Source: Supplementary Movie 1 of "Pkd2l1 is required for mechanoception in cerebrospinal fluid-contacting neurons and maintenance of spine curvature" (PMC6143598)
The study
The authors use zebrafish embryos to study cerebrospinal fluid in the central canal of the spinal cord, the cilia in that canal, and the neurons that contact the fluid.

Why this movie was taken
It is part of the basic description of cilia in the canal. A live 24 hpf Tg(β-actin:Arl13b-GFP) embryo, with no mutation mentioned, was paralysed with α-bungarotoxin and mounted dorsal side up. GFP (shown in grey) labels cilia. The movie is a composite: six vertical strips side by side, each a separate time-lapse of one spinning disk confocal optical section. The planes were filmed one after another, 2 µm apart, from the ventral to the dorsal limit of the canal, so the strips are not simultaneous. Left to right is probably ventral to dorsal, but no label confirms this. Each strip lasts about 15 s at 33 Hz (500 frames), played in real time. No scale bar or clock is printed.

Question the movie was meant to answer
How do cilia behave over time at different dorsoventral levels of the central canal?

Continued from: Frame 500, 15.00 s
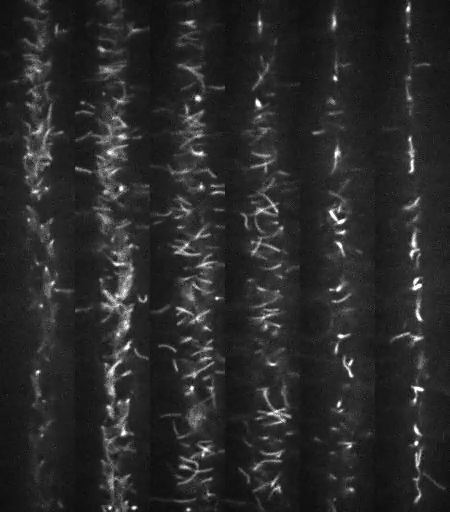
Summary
The central canal is lined by cells whose Arl13b-GFP-labelled cilia project into the cerebrospinal fluid. In other work, dynein drives many of these to beat and move the fluid. Here, clusters in the two probably ventral planes are redrawn within 0.03 s and stay rooted through 15 s, without visible recruitment, arrest or common rhythm. The third plane mixes still cilia with hazy beat envelopes; the straight line at the edge of one haze is a still cilium, present throughout. The fluid moves too: compact bright particles, probably vesicles, drift along the third and fourth planes at about a quarter to three-quarters of a canal width per second, nearly all toward the same end.

Some cilia beat too slowly, or not at all, yet change posture over seconds. In the second plane one tips from across the lumen into a lengthwise bow by 2.2 s and stays there. The fifth plane's pair closes into a V, then one arm shortens at 3.6–4.0 s and the other later curves. The fourth plane's fan is rearranged by 15.0 s. Each plane shifts by less than a pixel, so these are not tissue movements. A rocking of about 0.1 pixel at 1.5 Hz, in every plane, may be the heartbeat.

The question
The movie answers it largely. Rapid frame-to-frame change affects about 24, 40, 20, 4, under 1 and 0% of the lit area in planes one to six, so fast beating is strongest in the second plane, common in the first and third, sparse in the fourth and not detectable in the last two. Slow posture change is instead prominent in the third to fifth planes; the last plane's midline cilia barely move. The ventral-to-dorsal direction rests on unlabelled strip order, but it agrees with motile cilia being four times more numerous ventrally at 30 hpf (PMC6989091). Planes are not simultaneous, cilia were not counted individually, and 33 Hz sampling cannot fix beat frequency: one third-plane cilium appears to cycle at 5.4 Hz, which could equally be about 28 or 39 Hz.

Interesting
First, the particles trace flow. About a dozen in the third and fourth planes go one way. Beside the third plane's crossed cluster, one goes the other way and turns back (5.6–9 s), and another sets off the same way (14–15 s). Other work finds head-to-tail flow ventrally, the reverse dorsally, and local vortices (PMC6989091), so these planes may lie in the dorsal stream, with recirculation at one site. I am confident of the drift, less of its anatomical direction. The opposite stream is not seen; crowded cilia hide particles in the first two planes. Marking head and tail and injecting beads would test this.

Second, slow and fast cilia are close neighbours, as at the second plane's bow and the beating stretch beside it. The slow ones could be immotile cilia pushed by neighbours, cilia of fluid-contacting neurons, or immature motile cilia. I am confident of the mixture, not its cause. Cell-type markers with imaging above 100 Hz, in wild type and dynein-arm mutants, would separate these.

Third, dense second-plane cilia often form lengthwise blades for up to about a second (8.2, 12.05, 14.5 s). These could reflect a shared tilt, as reported for this canal, crowding, or a beat close to the frame rate. I am fairly sure they recur, but unsure why. Basal-body labelling would show rooting angles; planar polarity mutants would test the tilt.

